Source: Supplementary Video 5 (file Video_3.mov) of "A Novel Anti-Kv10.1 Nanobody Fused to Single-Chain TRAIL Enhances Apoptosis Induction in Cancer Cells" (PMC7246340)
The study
The authors fuse antibody fragments against the potassium channel Kv10.1 to a single-chain form of the death ligand TRAIL (scTRAIL), and test the fusions on human tumour cells in flat culture and in spheroids.

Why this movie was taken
It is one of a set of spheroid movies, untreated or treated with one of two fusions. Here human pancreatic cancer cells (Capan-1) are grown together with RLT-PSC pancreatic stellate cells and treated with 3 ng/mL scFv62-scTRAIL; the methods state that cycloheximide (8.9 µM) was present as sensitizer. Red is mCherry in the stellate cells; green is a caspase-3/7 reagent that stains nuclear DNA after cleavage, reporting apoptosis. Single panel, IncuCyte live imaging, fluorescence over a grey transmitted-light image. The clock runs from day 0, 0:00 to day 1, 0:00 (24 h after onset of treatment); frame interval not stated. Scale bar 300 µm; field 1.70 × 1.27 mm. The treatment label overlies the opening frame.

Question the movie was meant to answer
Does caspase-3/7 signal change in the mixed spheroid during treatment, and if so when, where and in which cells?

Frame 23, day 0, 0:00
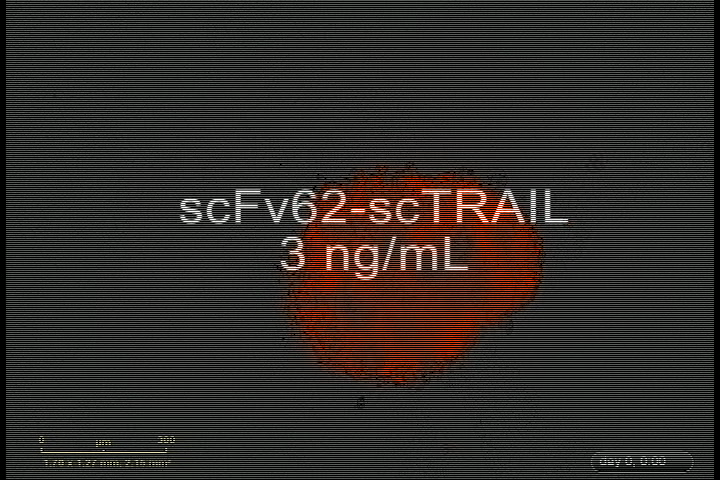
Two cell types share this spheroid: unlabelled Capan-1 pancreatic cancer cells and RLT-PSC stellate cells carrying mCherry, a simple model of the stroma-rich pancreatic tumour. The scFv62 fragment should dock the fusion onto cells displaying Kv10.1, so that its TRAIL part can cluster death receptors DR4 and DR5; in prostate cancer cultures an earlier scFv62-TRAIL also killed Kv10.1-negative neighbours [PMC3179451]. In other cells, clustered receptors recruit FADD and caspase-8, which activates caspases-3 and -7 directly or through mitochondria. Cycloheximide blocks the synthesis of short-lived inhibitors such as c-FLIP, lowering the threshold for death, and could itself stress the cells. The reporter stains nuclear DNA only after caspase-3/7 cleaves it, so it reads a late, committed step, and it can be assigned to a cell type only where single cells resolve.

At treatment onset the cells hold together as one compact, slightly lobed mass about 0.6 mm across. Stellate mCherry extends through most of it, somewhat weaker toward the middle, perhaps from fewer stellate cells there or from light lost in thick tissue. A few loose cells or fragments lie at the rim. No caspase-positive nuclei can be seen, but the treatment label hides part of the spheroid and the dimmed image shows no reporter signal anywhere, so executioner caspase activity cannot yet be judged.

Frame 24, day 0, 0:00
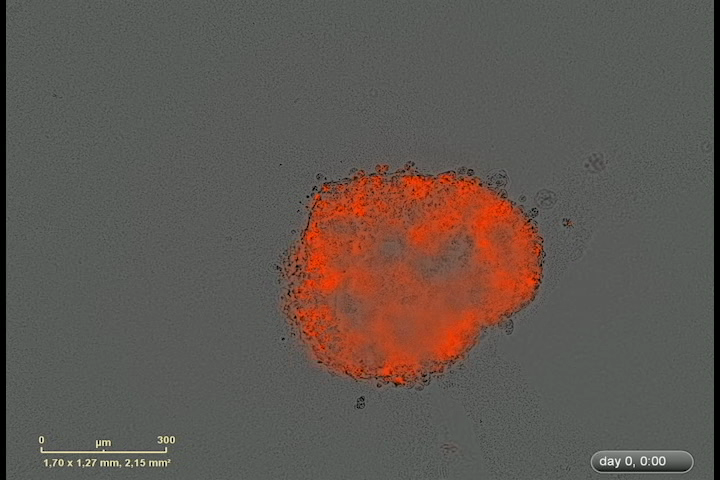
The clock still reads 0:00, so no biological time has passed; with the treatment label gone, the starting arrangement of the cells is fully visible. No caspase-positive nuclei appear anywhere, including the part that was covered. The medium also shows no reporter-channel glow, so this blank may mean that executioner caspases are quiet, or only that the reporter is not yet being read, and it is not a proven zero.

The stellate cells turn out to be unevenly distributed: mCherry is strong in patches around much of the rim and broken by several dim areas inside. This refines the earlier impression of a weaker middle, because light loss in thick tissue should give a smoother fall-off. The dim areas are probably islands rich in unlabelled Capan-1 cells, although cells lying out of focus could contribute. Most of the rounded cells loosely attached at the edge lack mCherry, so they may be cancer cells or dying cells that have lost the protein. Their presence at time zero means that loose cells alone cannot be taken as a drug effect.

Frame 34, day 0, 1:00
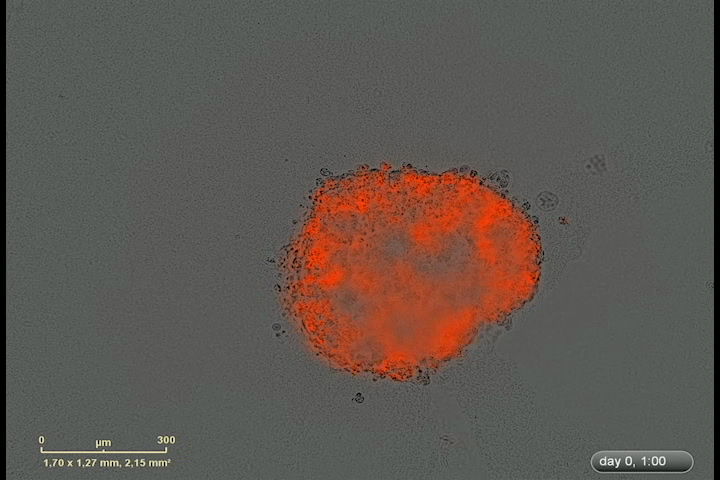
One hour into treatment, the tissue shows no caspase-3/7-positive nuclei in the mass or among the loose cells at its edge. The medium still carries no reporter-channel glow, so it is uncertain whether the reporter is being read yet, and the blank cannot be taken as proof that executioner caspases are silent. Even with a working reporter, little would be expected: in other cells given TRAIL with cycloheximide, the mitochondrial step before caspase-3 comes anywhere from 40 minutes to 8–12 hours after exposure [PMC4461398], and the fusion probably also needs time to penetrate the tissue. Receptor signalling could therefore already be under way.

The stellate cells keep their mCherry and the same arrangement of bright patches and dim islands, with only slightly softer borders that a small focus change could explain. That persistence supports a real difference in cell composition over a passing fluctuation. The mass stays cohesive, without clear shrinkage. A rounded, unlabelled cell now lies just off one flank; it may have been shed or drifted in.

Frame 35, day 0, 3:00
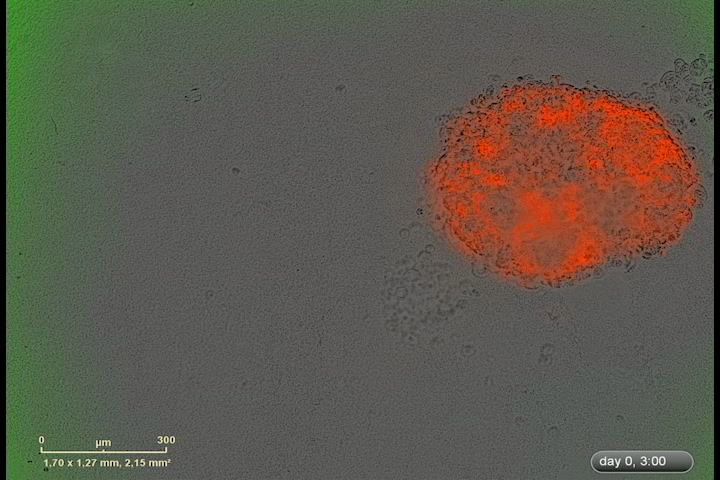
At three hours the cells give the first reading in which reporter-channel light is certainly present, and they show no detectable executioner response: no distinct caspase-positive nuclei appear in the mass or in the loose cells. A diffuse glow has appeared at the field edges since 1:00; it lies over cell-free medium without nuclear shapes, so it is background and not apoptosis. Its absence before means that this frame, and not the earlier ones, is the safer baseline. Slow drug penetration, a long delay before caspase-3 activation or masking by mCherry could each explain the silence.

The whole mass has shifted by about 0.4 mm, far too fast for it to have crawled, so it was carried passively. No 2:00 image is shown, and the new background and the shift arrive together, so the plate was probably handled in between. The mass keeps its size, but its outline is smoother and its stellate patches and dim islands are rearranged. Rotation or a different focal plane explains this better than cells re-sorting within two hours.

Groups of unlabelled rounded cells now lie on opposite sides of the mass, one out of focus. They may have been shed or swept in, so their appearance is not yet evidence of killing.

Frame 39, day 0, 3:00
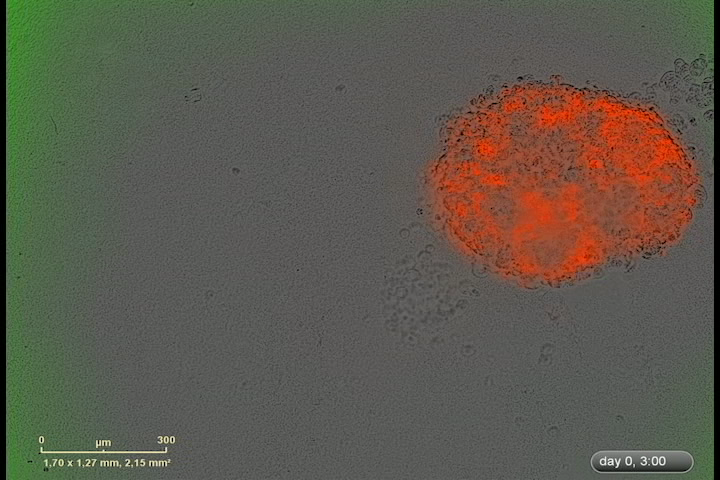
The clock still reads 3:00 and the same image is being held, so no biological time has passed. The spheroid, its stellate patches and the rounded cells beside it are unchanged, and there are still no distinct caspase-3/7-positive nuclei. This repeat adds no evidence that the cells are resisting the fusion; the three-hour silence remains a single observation.

The held view does help in reading the tissue. In the upper part of the mass, cell outlines are crisp and mCherry is grainy. In the lower part mCherry is smooth and blurred, forming a partial ring around a dim island, so those cells probably lie at a different height. The ring could be stellate cells surrounding a nest of Capan-1 cells, but with this blur its cell types cannot be assigned. Early apoptotic nuclei would be easiest to detect in the sharp regions and in the loose unlabelled cells, where mCherry cannot mask the reporter.

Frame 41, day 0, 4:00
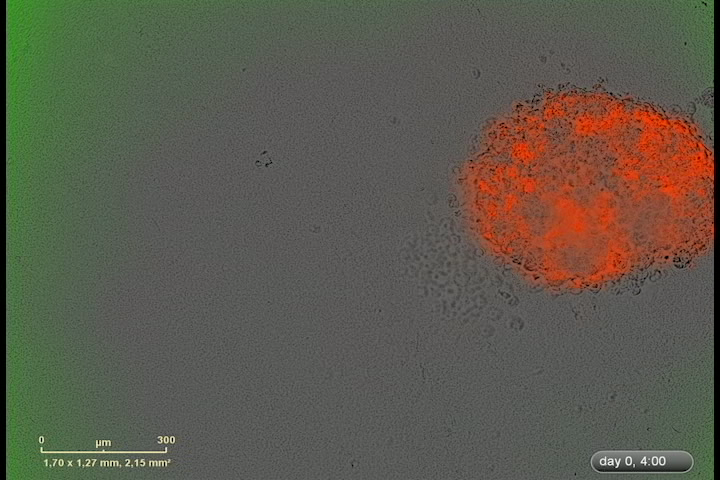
At four hours the tissue still shows no detectable executioner response: no distinct caspase-3/7-positive nuclei appear in the visible mass or among the loose cells, including unlabelled ones where mCherry could not mask the reporter. Upstream receptor or caspase-8 signalling could still be under way.

The spheroid has drifted another 80–90 µm or so and turned slightly, which takes part of it out of view, so signal there could be missed. The stellate patches, and the blurred partial ring around the dim island, travel together with their relative positions largely kept. The tissue therefore moves as one cohesive body, with no sign of cells re-sorting, which fits passive transport of a weakly attached mass. The out-of-focus group of rounded cells shifts in broadly the same direction, perhaps carried by the same flow or loosely tethered. Rounded cells still fringe the rim, but the drift and turn make any new shedding hard to judge.

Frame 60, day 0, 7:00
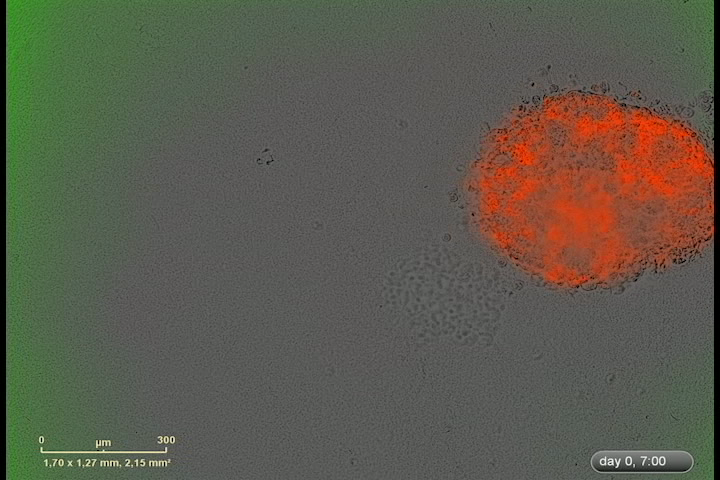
Seven hours in, the cells still show no detectable executioner response: no distinct caspase-3/7-positive nuclei appear in the visible mass or the loose cells. Slow drug penetration cannot easily explain the silence of loose cells bathed in medium. A low dose, few functional death receptors or slow signalling could, though some of these cells may already be dead and unable to respond.

The spheroid has nearly stopped drifting and keeps its size and stellate pattern, so cohesion holds; softer mCherry in the lower interior is probably a focus change. Along the upper rim, rounded cells stand out more separately from 6:00, suggesting loosening or modest shedding, although focus could contribute. A few small mCherry-positive bodies there show that some stellate cells or fragments are also loose.

The out-of-focus group of rounded cells moves roughly 60 µm away while the spheroid stays put, which weakens the earlier idea that the two are tethered.

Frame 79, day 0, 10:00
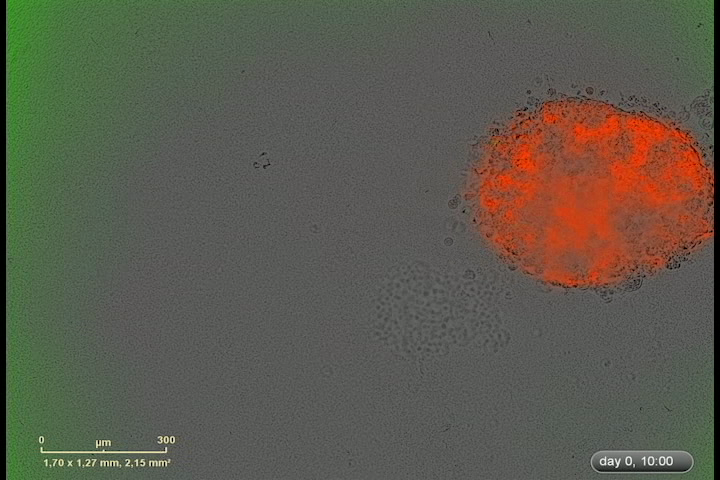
The spheroid may be giving its first hint of executioner activity. A faint caspase-3/7 speck appears at 10:00 among rounded cells on the rim facing the open medium, away from the cut-off side. It is weak and seen only once, so it is a candidate and not yet an established onset. Its cell type cannot be assigned, because Capan-1 cells, stellate cells and shed fragments mix there. If it persists, a start at the exposed surface would fit drug reaching outer cells first, although loosened cells could also be dying from lost attachment or cycloheximide stress.

More rounded cells and small clusters now stand off the rim, some already at 8:00, and one above the mass carries weak mCherry, which supports modest shedding that includes stellate cells. The mCherry-bearing body stays cohesive but is drawing in: its height falls by about 5% from 7:00 to 10:00, before any clear caspase signal, so compaction or loss of rim cells explains it better than apoptosis. The stellate patches keep their layout, but dim areas between them look broader; focus change, or less mCherry in some cells, could explain this.

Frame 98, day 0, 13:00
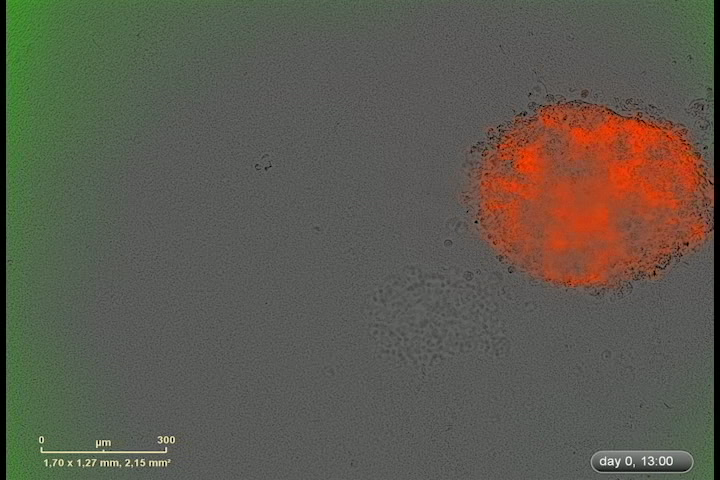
The rim continues to loosen while executioner activity remains, at most, sporadic. The candidate caspase-3/7 speck seen at 10:00 does not persist through the next hours, so it no longer supports an onset on that side. By 13:00 a few faint specks appear at the opposite upper rim, near the cut-off edge. They are again weak and over mCherry-positive tissue, and background glow is close by, so neither apoptosis nor a cell type can be assigned. Widespread, synchronous killing has not happened.

Rounded, unlabelled cells and granular fragments now form a rougher fringe, especially along the lower flank facing the cut-off edge. From 11:00 a thin strand roughly 50 µm long projects above the mass, perhaps a cell process or a fibre left by a detaching cell. The weakly mCherry-positive loose cell stays there, still round and caspase-negative, so detachment alone does not switch the reporter on within three hours. The core stays cohesive; its stellate patches soften on one flank, through focus or some mCherry loss.

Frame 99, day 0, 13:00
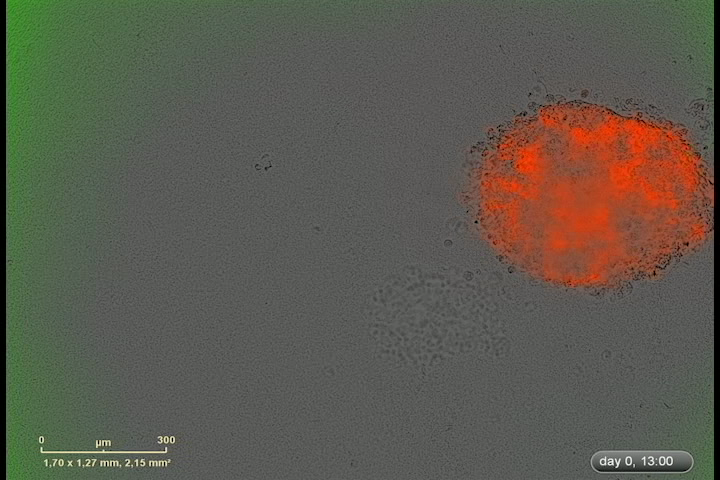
The clock still reads 13:00 and the same image is held, so no biological time has passed. The faint caspase-3/7 specks on the upper rim near the cut-off side are still there, but this is the same measurement shown again, so it cannot establish that those cells have committed to apoptosis.

The held view does show where the silence means most. The loose, rounded, unlabelled cells along the lower flank and around the upper rim carry no distinct signal, and mCherry cannot mask it there, so executioner activity in these exposed cells is below detection at this hour. They may be alive and merely detached, or dead without caspase-3/7 activation. The interior is less informative: mCherry is smooth and blurred there, so dying Capan-1 or stellate cells deep in the mass could go undetected.

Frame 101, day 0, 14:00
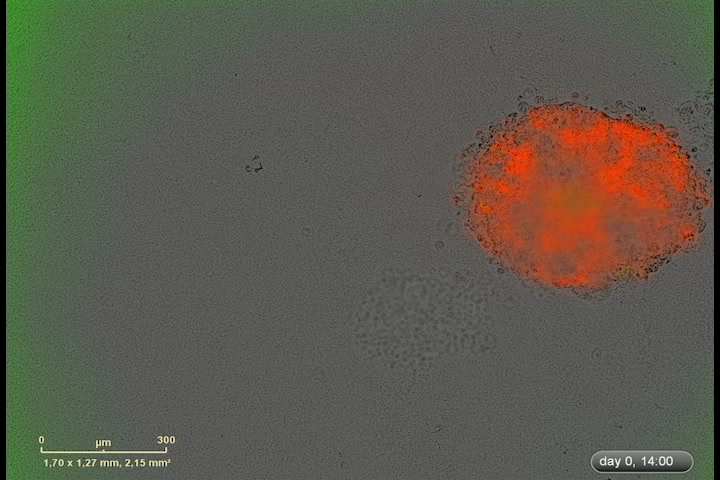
Executioner caspases now appear to be switching on in the tissue, in several places within about an hour. The faint speck on the upper rim near the cut-off side keeps its place relative to the stellate pattern, as does a brighter one on the opposite flank, so the 13:00 signals look more like real apoptotic cells than I allowed. A granular caspase-3/7 patch also appears along the lower rim among rough, rounded cells.

Most striking is a diffuse glow, roughly 140 µm wide, near the middle of the mass. Its lack of nuclear outlines fits many reporter-stained nuclei blurred by overlying tissue, though one frame cannot exclude a focus or background effect. A central focus is not what simple outside-in drug delivery predicts. In other tumour spheroids, starved inner cells raise the TRAIL receptor DR5 and become hypersensitive [PMC7560834], but starvation could also kill them independently of TRAIL. The study's untreated mixed spheroid carries a similar weak central signal at this hour, so the onset alone cannot be credited to the fusion. Overlap with mCherry does not identify the dying cells as stellate. The spheroid drifts about 25 µm and remains cohesive.

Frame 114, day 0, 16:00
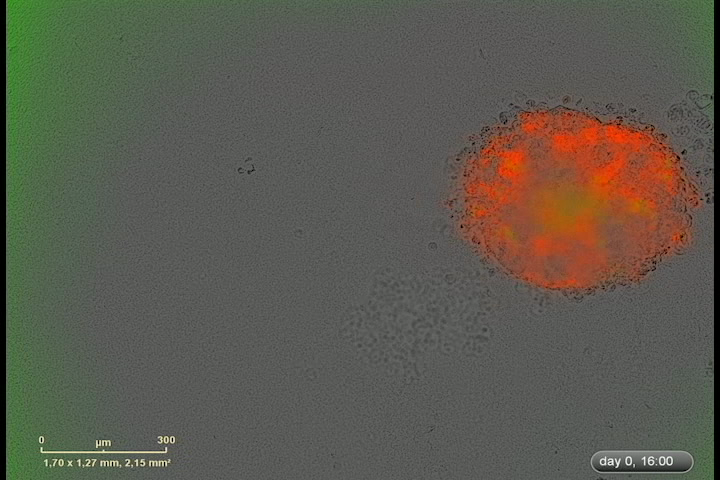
Executioner caspase activity is now spreading through the spheroid, and cells in its centre, as seen in projection, contribute most of the signal. The central caspase-3/7 glow strengthens at 15:00 and again at 16:00, widening to roughly 180 µm. This persistence while the mass drifts makes a background effect, left open at 14:00, unlikely. Signal here is now about twice that in the untreated mixed spheroid at the same hour, a first hint of a treatment effect, though from one spheroid each. New foci appear at 15:00 midway between centre and rim on opposite sides and brighten by 16:00, when another becomes clear within a strong stellate patch. In other cells, caspase-3 activation takes minutes once committed, so this staggered rise probably reflects cells reaching their threshold at different times.

The granular patch on the lower rim stays weak but persists, so some surface cells are probably dying too. Loose unlabelled cells remain without distinct signal, which still argues against simple outside-in killing. The foci cover both mCherry-rich and mCherry-poor tissue, so the dying type is unresolved. mCherry drops in part of the centre, perhaps from dying stellate cells or refocusing, but the tissue stays cohesive, without clear shrinkage.

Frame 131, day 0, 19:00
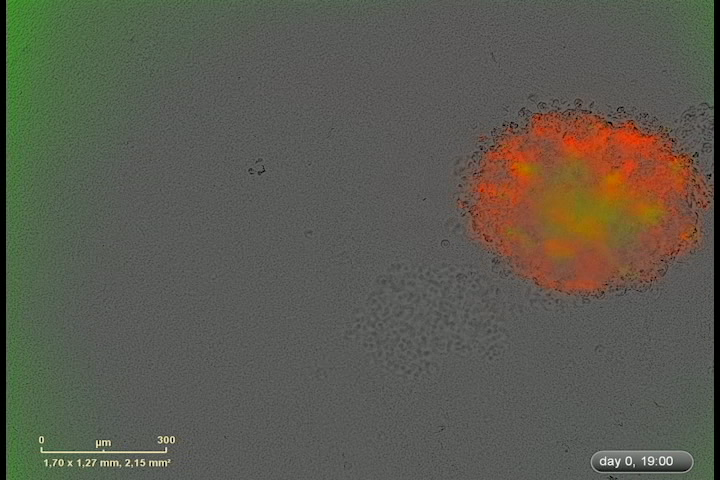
Executioner activation keeps recruiting cells, and separate sites of apoptosis are joining up. The central caspase-3/7 glow widens at each hour and by 19:00 has merged with the brightening focus on one flank, forming an irregular zone roughly 300 µm long. An extension toward the upper rim and a patch in the lower stellate region also strengthen. Because the reporter stays bound to DNA, this gradual rise probably sums successive deaths and does not measure caspase activity at one moment. Central signal is now over three times that in the untreated mixed spheroid at the same hour, which fits a treatment effect added to a core that dies anyway.

The mass is thickest centrally, so out-of-focus cells on its upper or lower face could contribute to the glow as well as deep ones. Reporter now overlaps several mCherry patches as well as mCherry-poor areas, making death in both cell types plausible but unproven. The upper rim keeps the strongest mCherry, but stellate signal around the rim has fallen by a little under a tenth since 16:00 even where there is almost no reporter. The loose unlabelled cells still show no distinct signal. The tissue remains cohesive and about the same size, so apoptosis has not yet dismantled it.

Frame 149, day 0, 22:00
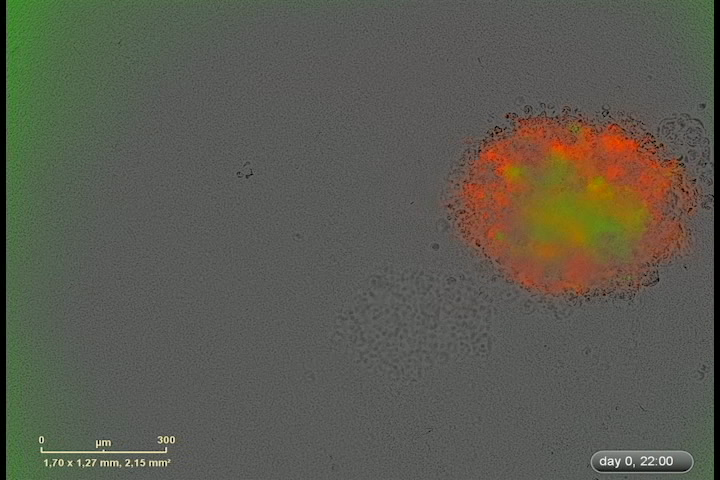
The tissue is deepening and widening its apoptotic response together. From 19:00 to 22:00 the central caspase-3/7 signal rises by about half and the reporter-positive area by over a quarter, as the zone extends its arm toward the upper rim and fills in a dim area toward the lower flank. This is expected if more cells within and beside affected regions cross their threshold. In much of this zone the reporter now dominates over mCherry. Rising reporter in neighbouring Capan-1 cells could tip the overlay that way without any stellate loss.

Discrete sites also mature: midway foci brighten, and a small granular cluster on the upper rim, traceable from 19:00, doubles in brightness, so some surface cells die too. A rim site near the cut-off side weakens, perhaps by refocusing or loss of fragments.

The outer stellate patches keep their layout but not their brightness: mCherry in reporter-poor rim tissue falls by about 15% in these three hours, while cell outlines there stay sharp and the untreated spheroid hardly changes. Stellate cells may be leaking or degrading mCherry as they die, or cycloheximide may prevent its replacement. The mass keeps its size and cohesion. A cluster of unlabelled rounded cells beside it comes into focus without distinct signal, so loose cells still do not lead the killing.

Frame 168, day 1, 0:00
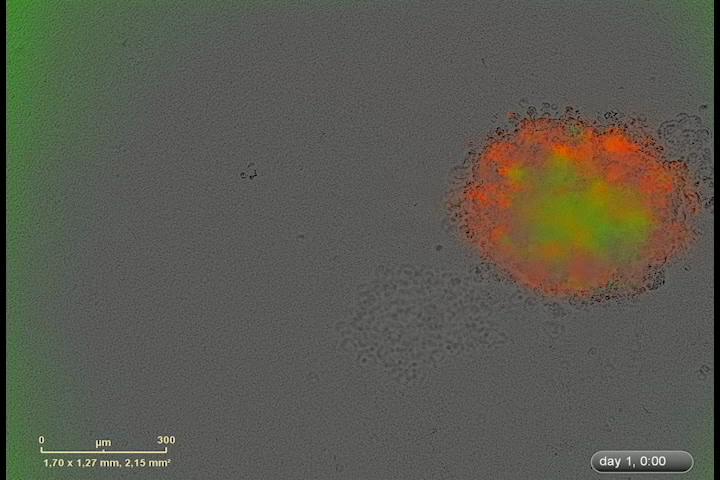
The tissue ends its first day with executioner activation still building centrally, at roughly three-quarters of its earlier pace. The caspase-3/7 zone brightens by about 15% and its gaps fill, most clearly toward the left-hand interior and along the arm to the upper rim, while its reporter-positive area grows by about 12%. This fits more cells dying within and around regions already affected.

The small focus on the left flank and the upper-rim cluster soften instead; since the reporter binds DNA, refocusing or loss of fragments is likelier than reversal.

Outer stellate patches remain recognisable but keep fading: mCherry in reporter-poor rim tissue is about a third below its 13:00 level, whereas the untreated mixed spheroid loses only a few per cent. Loose unlabelled cells still lack distinct signal, and the mass neither shrinks further nor breaks up. Overall, the response became convincing around 14 hours and stayed mainly central, in projection. The untreated spheroid also develops a central signal, about a quarter as strong at 24 h, so the treated response is a strong enhancement of a pattern that arises without the fusion. The dying cell type remains unresolved, and cycloheximide alone would still be needed to separate TRAIL killing from sensitizer stress.

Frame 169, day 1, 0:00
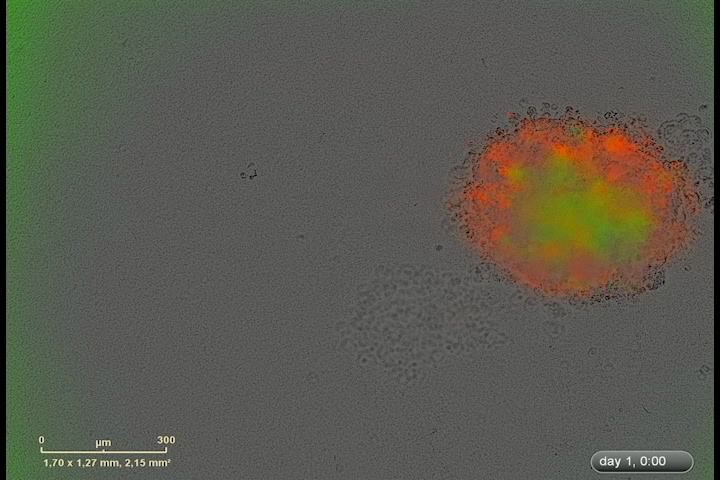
The clock still reads day 1, 0:00 and the same image is held, so no biological time has passed. The unchanged caspase-3/7 pattern does not show that the apoptotic response has reached a plateau.

The held view shows what the endpoint can support. Across the centre, reporter is smooth and without nuclear outlines, so dying cells cannot be counted there or assigned to Capan-1 or stellate cells. Patches of mixed signal within the zone show that mCherry still overlaps it in projection, but the two signals could come from cells at different depths.

Faint granular reporter is also visible among rough cells on the upper rim and, more weakly, along the lower rim. The silence I described for loose cells therefore applies to the clearly detached, unlabelled ones and not to the whole surface. Some surface cells are probably dying too, although the strongest response remains central in projection.

